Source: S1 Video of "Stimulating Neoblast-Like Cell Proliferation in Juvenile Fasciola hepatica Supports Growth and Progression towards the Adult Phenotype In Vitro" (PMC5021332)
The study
The authors set out to build a simple system for keeping juvenile liver fluke (Fasciola hepatica, a parasitic flatworm) alive outside a host. Newly excysted juveniles are kept at 37°C in 5% CO2 in different media and sera, and their survival, size, anatomy, body surface, dividing cells, secreted proteins and movement are examined.

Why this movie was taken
It records the behaviour of live juveniles kept for 39 days in RPMI medium with 50% chicken serum. A companion movie shows a fluke kept for 205 days in the same medium. Several whole worms share one field, seen as pale bodies on a dark background; there is no fluorescent marker, drug or genetic treatment described. The paper's routine worm images came from a Leica MZ125 microscope with a Unibrain Fire-i camera; that this movie used the same set-up is likely but not stated. Single panel, 114 frames, 640 by 480 pixels. Frame interval and scale are not given, and there is no printed clock or scale bar.

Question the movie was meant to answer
How do juvenile fluke move at this time in culture, and what does each worm do with its body shape and position?

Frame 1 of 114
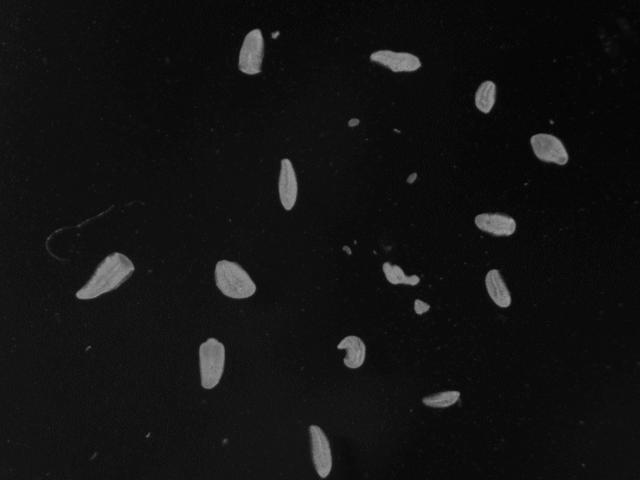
Each pale body is a whole juvenile liver fluke, and its shape depends on which muscles are contracting. Flatworms have no rigid skeleton. From other work, circular, longitudinal and diagonal muscle fibres lie beneath a syncytial tegument and squeeze a fluid-rich parenchyma: circular contraction makes the worm long and thin, while longitudinal contraction makes it short and broad. Paired cerebral ganglia and nerve cords coordinate this, and the oral and ventral suckers can anchor the body. In a host, these movements carry the juvenile through gut wall and liver. Here, after 39 days in chicken serum, the movie asks whether the neuromuscular system still works and whether shape changes move the worms without tissue to grip.

About fourteen worms lie scattered, in different postures. Some are slender and extended, others broad and leaf-like; one is curled into a C and another is bent with a narrowed waist, which suggests bending and local constriction. Lengthwise streaks inside several bodies may be gut caeca or folds of the body wall. Size differences may reflect uneven growth as well as contraction, and the smallest bodies could be stunted worms or debris. The varied postures fit independently active animals, but one frame cannot show motion or viability.

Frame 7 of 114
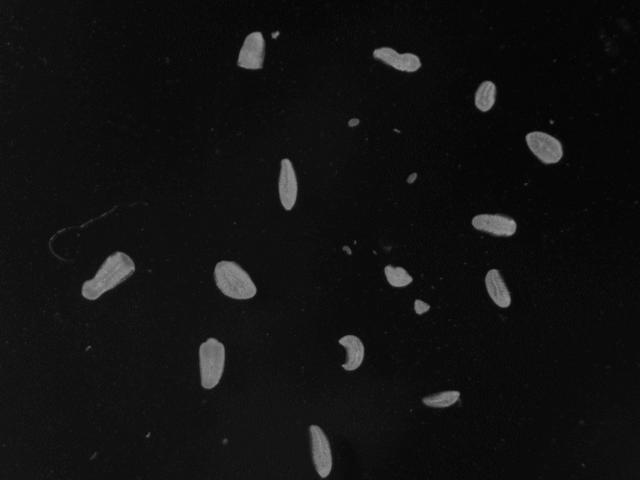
Several juveniles are alternately pushing out and withdrawing one end of the body, so neuromuscular control of shape still works in these worms after 39 days. The waisted worm draws its knob-like end into a compact body, so its waist was part of an active movement. Its leaf-shaped neighbour at the edge of the group retracts a pointed tip, rounds up, then lengthens slightly at the opposite end. Another worm extends a narrow end, which then thickens and partly withdraws. The largest keeps its tapered end out at first, then pulls it back into a blunt knob behind a neck. At the group's upper margin one worm starts to pinch at mid-body, and the uppermost oval shortens by about an eighth.

Probably, local circular contraction squeezes parenchyma into the extending end and longitudinal muscle retracts it, like probing. In two of these worms a small dark spot lies behind the probing end; it may be the ventral sucker, which would make that end the front. In other trematodes the body-wall muscle is best developed ahead of this sucker (PMC4571110). The C-shaped worm opens slightly, fitting relaxation along its inner side. The worms are not synchronised: several barely change, so they may be resting. Net displacement is small, perhaps because a sucker gains little grip, which cannot be seen.

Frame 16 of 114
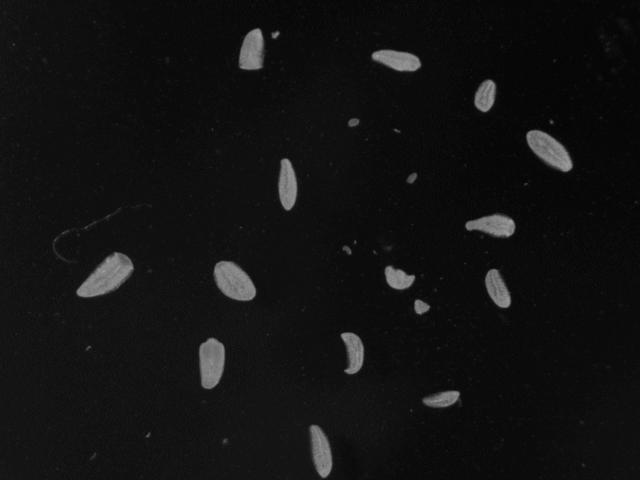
Several juveniles now complete a retract-and-extend cycle, so the probing repeats and is not a single twitch. The compact worm beside the leaf-shaped one shortens further, hooks its leading end to one side, then pushes it out again and straightens it into a narrow neck with a small knob. One-sided longitudinal contraction probably makes the bend, and circular contraction the neck. The largest worm first shortens abruptly, losing its neck and knob, and only then lengthens again into a smooth taper. The worm that pinched at the group's margin also shortens, then re-extends. The leaf-shaped worm elongates quickly, then more slowly, into a slim blade.

In each, the opposite end hardly shifts, so reach changes without crawling; a gripping ventral sucker or simple drag of the broader body could explain this. The C-shaped worm keeps uncurling, while a small neighbour deepens a notch along one edge. About half the worms stay nearly still, so activity remains individual.

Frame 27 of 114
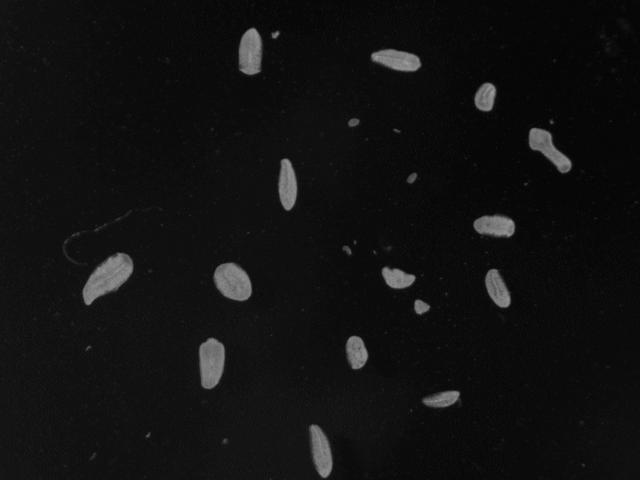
The juveniles combine retraction, waisting and turning, and each worm follows its own timing. The worm with the narrow neck pinches behind its knob, then the neck widens and the front end sinks into a blunt, compact body. Its broad end stays put, as expected if longitudinal muscle pulls toward an anchored or dragging rear. The largest juvenile withdraws its taper, then pushes out a tip hooked to one side, so successive probes change direction.

The large oval worm at the group's edge holds its shape, then quickly narrows into a club. The constriction starts behind one end and spreads along the other half. Its length hardly changes while its outline shrinks by about a fifth, so circular muscle probably rounds that half in cross-section, or its thin margins fold, and some tissue may shift into the broad end.

The C-shaped worm opens slowly, then within about three frames shortens by a quarter into a broader oval. Its outline shrinks by about a sixth, so strong longitudinal contraction that thickens the body out of view explains this best; rolling onto its flat face would probably have enlarged the outline. A central juvenile rounds up; several others barely change.

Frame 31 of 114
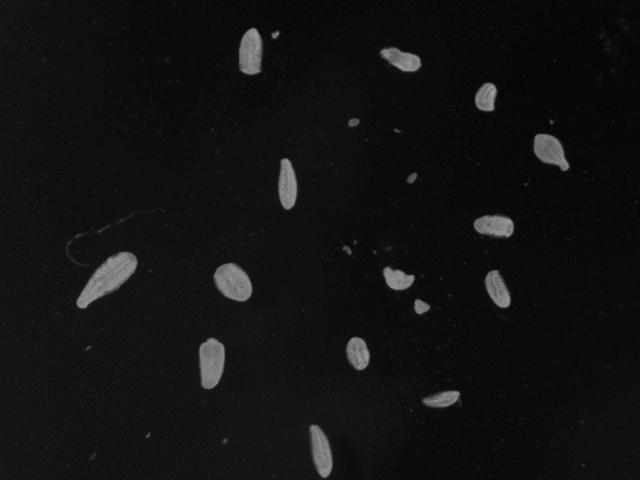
The club-shaped juvenile's squeeze moves on toward the narrow end. Its broad part widens progressively along the neck until only a short knob remains, so a band of circular contraction is probably passing down the body, with tissue refilling the part it leaves and flattening again. In juvenile liver flukes, normal motility has been described as waves of circular contraction running from front to rear (PMC4730779); if this is one, the narrow end is the rear. The narrow tip stays nearly still and pulls back slightly only at the end, while the broad end moves up behind it. This qualifies the earlier pattern of one fixed end: the tip could be the holding point, like part of an inchworm step, although sucker grip is only a guess and the shift is small.

The largest juvenile straightens its hooked tip into a long taper with a small knob, slimming as it does so. Its blunt end also shifts slightly outward, which fits circular squeezing along much of the body. The slender worm that pinched before withdraws one end steadily and forms a waist again, while its other end stays put. The notched worm deepens its indentation, and most others stay quiet.

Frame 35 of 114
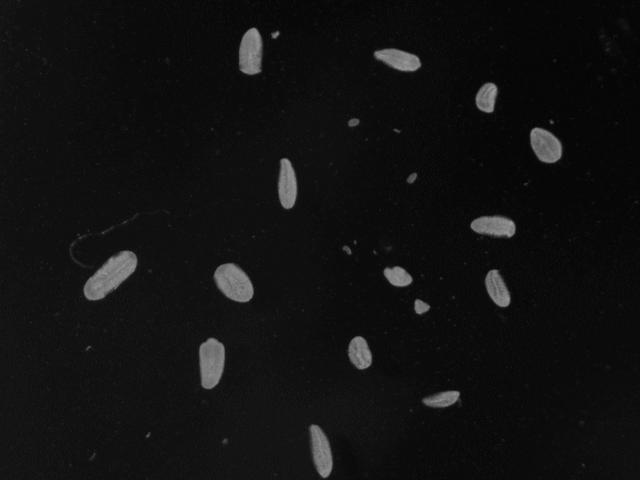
The club-shaped juvenile finishes its squeeze: its knob and neck vanish into the body almost at once, leaving a rounded oval. It then lengthens more slowly at the opposite end, shifting slightly away from where the tip had been. As the contraction band reaches the narrow end, strong longitudinal contraction probably pulls the remaining neck in, and the displaced tissue helps push out the other end. This weakens the inchworm reading: if the tip was gripping, it let go before the body advanced to it.

The largest juvenile retracts more gradually, its taper thickening into a blunt sausage while the opposite end stays put. The waisted slender worm does the reverse, smoothing its waist and re-extending its tip from a steady rear, and a nearby oblong worm lengthens slightly.

The notched juvenile largely closes its indentation and becomes compact, so the notch was mainly a reversible bend or edge fold, not lasting damage. Most others remain quiet.

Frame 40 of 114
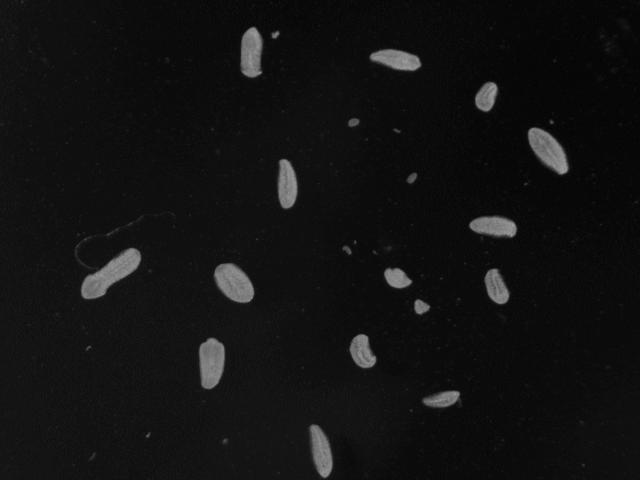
The oval juvenile at the group's outer edge continues its outward push, turning into a long spindle. It lengthens mostly in the middle of the interval, then slows, and its width falls while the opposite end shifts much less. Circular contraction probably squeezes a nearly constant tissue volume lengthwise, so this is again reach from a held or dragging rear, not crawling.

The largest juvenile gradually forms a waist that sets off a rounded knob, indented more on one side, and its two ends move slightly apart. That fits a local band of circular contraction pushing tissue both ways, with some one-sided pull. A fine thread has drifted steadily across to touch this worm. It moved at an even pace while the worm extended and withdrew, so slow medium flow probably carries it and the worm does not.

The formerly C-shaped juvenile bends from an oval into a kidney shape with a hooked end. Its internal streaks curve too, which favours true bending by longitudinal muscle on the inner side over a simple edge fold. The small oval near the group's outer side shortens by about a tenth, and most others change little.

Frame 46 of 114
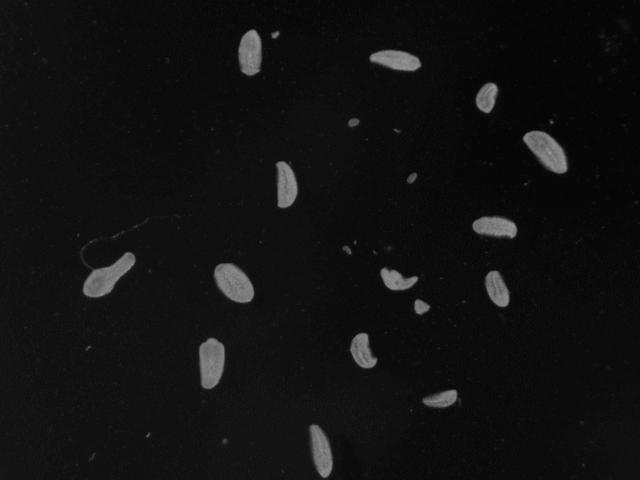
The largest juvenile turns its local waist into a longer squeeze that travels toward the opposite end. The constriction spreads along the thick arm over several frames, leaving a slim, shorter neck, while the knob beyond the original waist swells into a broad bulb. A band of circular contraction moving along the body probably pushes parenchyma, and perhaps gut contents, into the bulb, with some longitudinal shortening. This is peristalsis-like and resembles the front-to-rear waves described in juvenile flukes (PMC4730779), which would make the knob end the front; that end also did the earlier probing. The worm hardly changes place. The thread keeps drifting at the same pace as the worm reshapes, so its contact does not show attachment.

The notched juvenile reopens its indentation and stretches one end into a pointed arm, becoming a crescent. The return of the notch supports reversible bending or edge folding.

The spindle at the outer edge shortens slightly and swings one end sideways, probably by one-sided longitudinal contraction. A slender worm shortens into a D-shape with one straight edge, by bending or partial rolling. The kidney-shaped worm holds its hook.

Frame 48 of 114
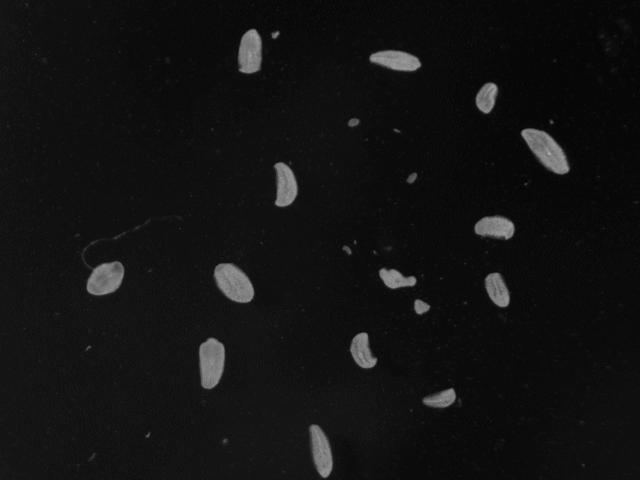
The long-necked juvenile abruptly withdraws its arm as its travelling squeeze reaches the far end. Most of the arm shortens and thickens first, from the bulb outward, then the remaining stub sinks into a compact oval; within two frames the worm loses about a third of its length. Strong longitudinal contraction probably pulls the arm in while the circular muscle behind the passing band relaxes. The bulb end shifts only slightly inward, so reach is lost with little travel. A darker patch at the withdrawn end may be a dimple where the tip folds in, or a sucker seen through the body wall. Now contracted, this worm looks no larger than its oval neighbour, so calling it the "largest" partly reflected its extended posture.

The D-shaped worm bows into a shallow crescent as its straight edge turns concave and its ends draw slightly together, which favours one-sided longitudinal contraction over simple rolling. The notched worm's pointed arm becomes a blunt knob, while the outer spindle lengthens and slims slightly. Most other worms hardly change.

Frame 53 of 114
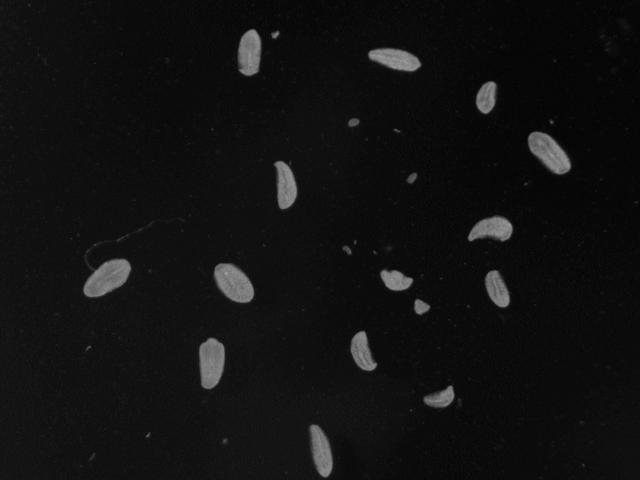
The juveniles again pair retraction in some worms with extension in others. The outer spindle holds its length at first, then withdraws one tip quickly and becomes a broad, blunt oval. Its opposite end barely shifts, so longitudinal muscle probably shortens it toward a held or dragging rear.

The flat-edged oval below it steadily draws out one end into a curved, tapered tip, becoming comma-shaped as its lower edge turns concave. Lengthening together with bending suggests circular squeezing of that end plus stronger longitudinal pull on the inner side.

The worm beside the thread re-extends gradually at both ends from its compact oval, so its rapid withdrawal was a reversible contraction. The dark patch at its end disappears as it lengthens, which favours a temporary infolding over a sucker, although a sucker turned out of view remains possible.

The notched worm absorbs its knob into its body, then a shallow indentation returns. The hooked worm straightens slightly; most others stay quiet.

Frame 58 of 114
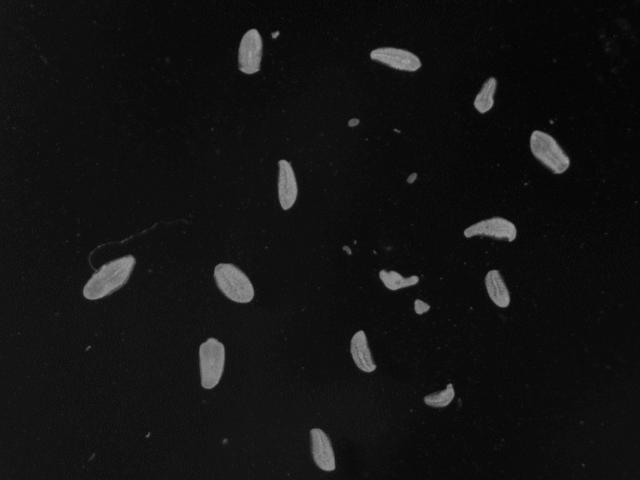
The juveniles keep probing with one part of the body while the rest stays put. The comma-shaped worm drives its tapered tip outward over the first half of the interval, then stops lengthening. The tip swings into line, then blunts and droops slightly, so circular squeezing probably extends it while changing one-sided longitudinal tone steers it. Its broad end develops a small hooked corner, which could be a local pull or an edge fold.

The outer oval briefly pinches at mid-body, setting off a broad, angular end. The waist then softens with little change in length, so this local circular contraction moves tissue within the worm without extending its reach. A small juvenile nearby steadily narrows one half into a neck, and the notched worm pushes out its arm again, late in the interval, ending in a small knob.

Two worms that had been still for most of the movie are now active: the lowest shortens from both ends, and the small slender one nearby pulls one corner up into a pointed knob. Their earlier stillness was therefore rest, not death. The worm beside the thread lengthens mainly at one end, while the thread keeps its slow, even drift. Several others stay quiet.

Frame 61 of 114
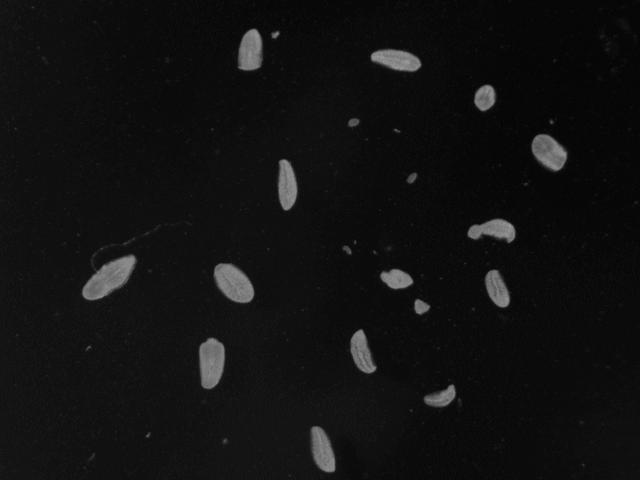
Three juveniles at the group's outer side withdraw at once, though at different rates, so this is probably coincidence and not a shared signal. The small necked worm shortens only a little at first, then pulls its whole neck in to become a compact oval while its broad end stays put. Longitudinal muscle probably shortens it as the circular muscle of the neck relaxes. Its outline also shrinks, so displaced tissue probably thickens the body out of view. The notched worm absorbs its knobbed arm sooner and then holds still, with a small indentation left at the other end. The outer oval shortens by about a fifth from both ends and broadens slightly, so neither end acts as a fixed anchor.

The comma-shaped worm instead swells its tip into a round knob as a waist tightens behind it, and its reach falls slightly. A ring of circular contraction probably traps tissue in the tip while longitudinal muscle draws it back. Its hooked corner persists. Most others stay quiet.

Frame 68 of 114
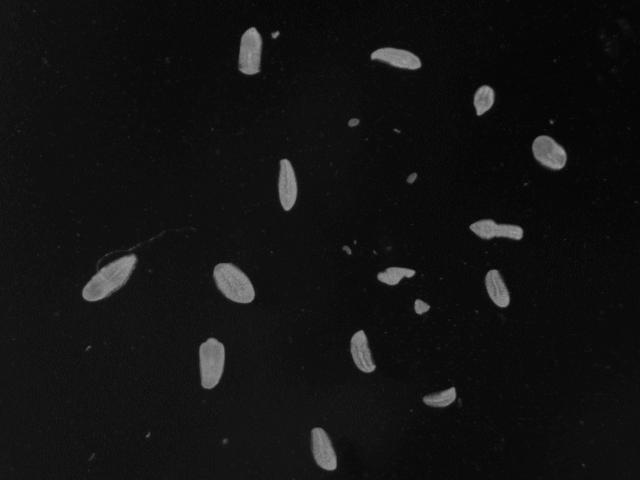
The comma-shaped juvenile turns its trapped knob into a travelling squeeze and switches which end it extends. The waist shifts toward the broad end as the knob swells into an arrowhead, so a band of circular contraction probably pushes parenchyma, and perhaps gut contents, into the tip. The squeeze then spreads along the rear half, which narrows into a straight shaft and lengthens outward, quickly at first and then slowly, while the arrowhead's tip stays nearly still. The start at the probing end fits the front-to-rear waves described in juvenile flukes (PMC4730779). The hooked corner smooths away, so it was a reversible pull or edge fold.

The notched worm pushes its arm out again, drooping at first and then swinging to the other side, so one-sided longitudinal tone probably steers it as it extends. The compact small juvenile slowly regrows a short point, now at the end opposite its lost neck. The worm at the group's upper edge shortens, then lengthens late at its square end, and the lowest worm shortens a second time.

The thread slides closer along its worm, which hardly moves, so slow medium flow is the likelier carrier. Most others stay quiet.

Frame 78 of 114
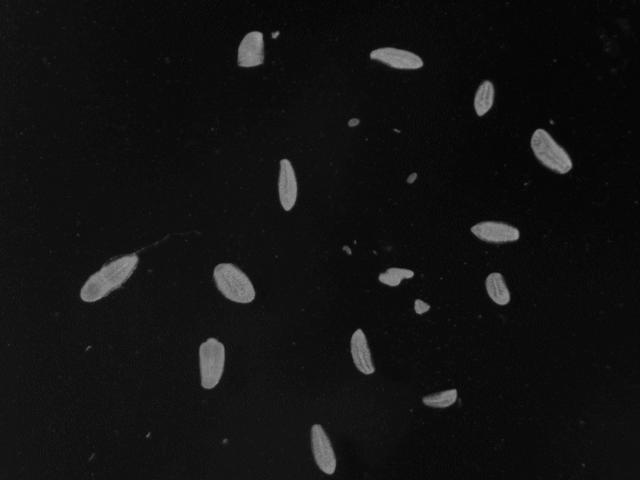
The arrow-shaped juvenile completes its travelling squeeze and then returns to a simple lengthwise stretch. The bulb swallows most of the shaft almost at once, leaving a stub as the narrowed zone reaches the far end, so longitudinal muscle probably shortens the shaft while the circular band runs off the body. Both ends move inward, so the pointed tip is not a fixed anchor here. The stub then merges into a broad lozenge, and the worm lengthens more slowly at both ends into a smooth spindle, probably by gentler circular contraction along the whole body.

The outer oval also lengthens and slims, mainly in the second half of the interval. The small pointed juvenile extends its rounded end while its tip stays put, becoming lens-shaped. The upper worm does the opposite, shortening from both ends into a broad, lopsided block, and the small oval below the spindle shortens abruptly at the end. The notched worm's arm lifts briefly, then pulls in slightly.

The thread-bearing worm makes a shallow waist that goes no further. The thread's loop slips out of view against it and a short end appears beyond the opposite flank, so the thread runs over or under the body and is not fixed to its side. Most others hardly change.

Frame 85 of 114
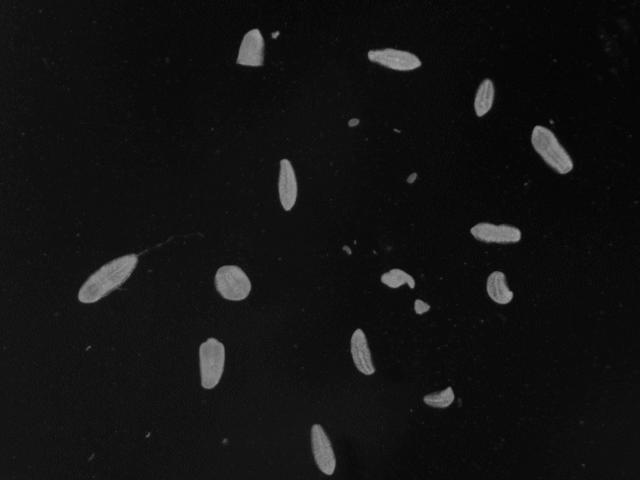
Bending dominates this interval: three juveniles pull one side of the body shorter than the other, probably by one-sided longitudinal contraction. The notched worm swings its arm across and curls it into a downward hook, erasing the upper indentation, which again marks that dent as a reversible bend. The small oval below the spindle develops a concave flank and a hooked end while its internal streaks curve with it, so this looks like true bending. The crescent-shaped worm draws one corner up into a point, and its straight edge turns concave, although edge curling could contribute.

The large oval beside the thread-bearing worm shortens quickly into a near-disc and then holds it, so longitudinal muscle probably keeps its tone. The outer oval withdraws mainly one end, then pushes it back out slightly farther and more tapered, while its other end shifts little. The spindle dents on one side only at the end, and the thread-bearing worm smooths into a slimmer taper. Most others stay quiet, and none travels appreciably.

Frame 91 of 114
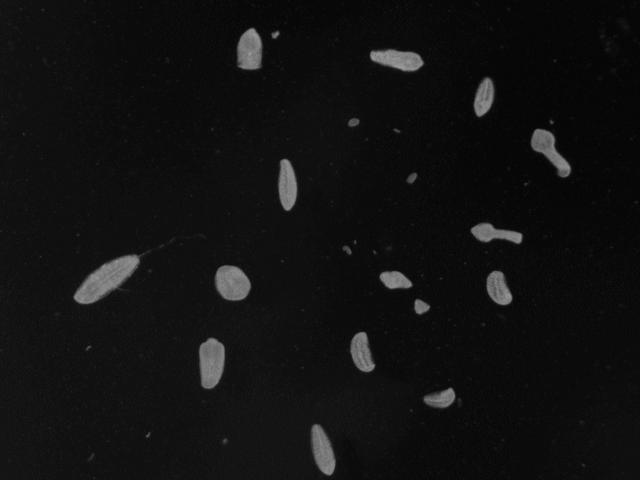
Two neighbouring juveniles narrow half the body into a shaft, probably by circular contraction spreading from mid-body toward one end. The spindle leads: its one-sided dent becomes a full waist, and the shaft then thins steadily, its far end last, restoring the arrowhead form it made earlier. The outer oval follows slightly later, leaving a squared bulb and a small knob at the shaft's tip. Neither worm lengthens much, and neither bulb clearly swells in outline, so the shafts are probably rounding up or folding their thin margins, with displaced tissue thickening the bulbs out of view. A dark patch appears in the outer oval's knob; it could be a sucker or an infolded tip.

The notched worm first curls its hook more steeply downward, then uncurls it and absorbs the arm, becoming a compact lozenge. The small oval below the spindle also straightens partly, which fits a reversible bend. The thread-bearing worm lengthens slightly at its free end, while a lower worm shortens and bows. Most others stay quiet.

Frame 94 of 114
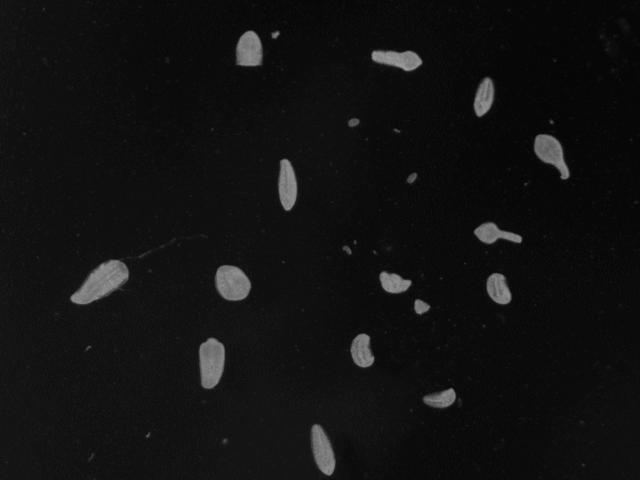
The outer oval draws its bulb toward a nearly stationary shaft tip. The bulb widens along the shaft until only a thin tail remains, and its far end moves inward, so the band of circular contraction is probably moving on toward the tail while longitudinal muscle shortens the worm. It runs in the same direction as this worm's earlier squeeze, though tip grip remains a guess. The arrowhead worm also swells its bulb slightly and thins its shaft, while an elongate worm nearby forms a waist that sets off a similar bulb.

The thread-bearing juvenile withdraws its thread-side end into a broad, blunt shape, while its opposite end narrows and pushes out slightly, so tissue is probably redistributed under unequal muscle tone. The thread stays in place as that end retreats, again showing that it is not carried by the worm.

The notched juvenile regains its indentation and lifts a small pointed corner. The lower bowed worm shortens and curves further, fitting stronger one-sided contraction. Most others stay quiet.

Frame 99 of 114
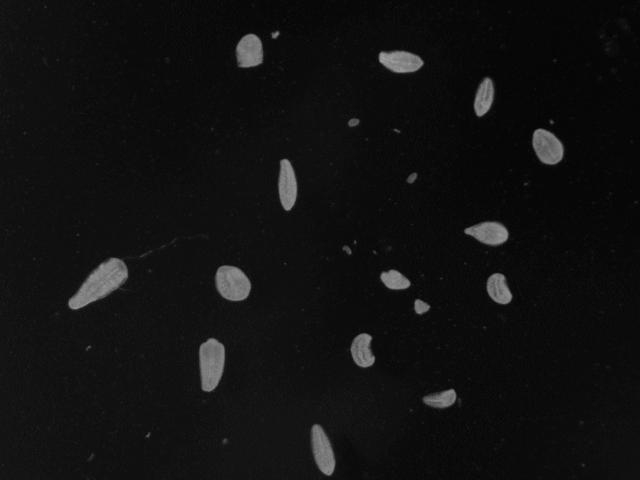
Three juveniles end their half-body squeezes in the same way, by refilling the narrowed half. The outer oval goes first: its bulb swallows the tail to a short knob, then absorbs it almost at once, leaving a rounded oval that slowly lengthens slightly at the other end. The arrowhead worm follows, pulling in its shaft slowly, then fast, while its bulb broadens; it then pushes out a narrow, knobbed tip opposite. The upper waisted worm widens into a spindle with only a blunt neck left.

Probably a band of circular contraction runs off the end of each shaft as longitudinal muscle shortens it, and the returned tissue can be squeezed toward the other end. The outer oval and the arrowhead worm each made this sequence earlier in the same direction, so it looks like a recurring front-to-rear wave followed by renewed reach. The oval's tip again retreats before the body arrives, which further weakens the tip-grip guess.

The thread-bearing worm lengthens at its free end, the notched worm fills its dent, and the lower bowed worm curves more. Travel remains small.

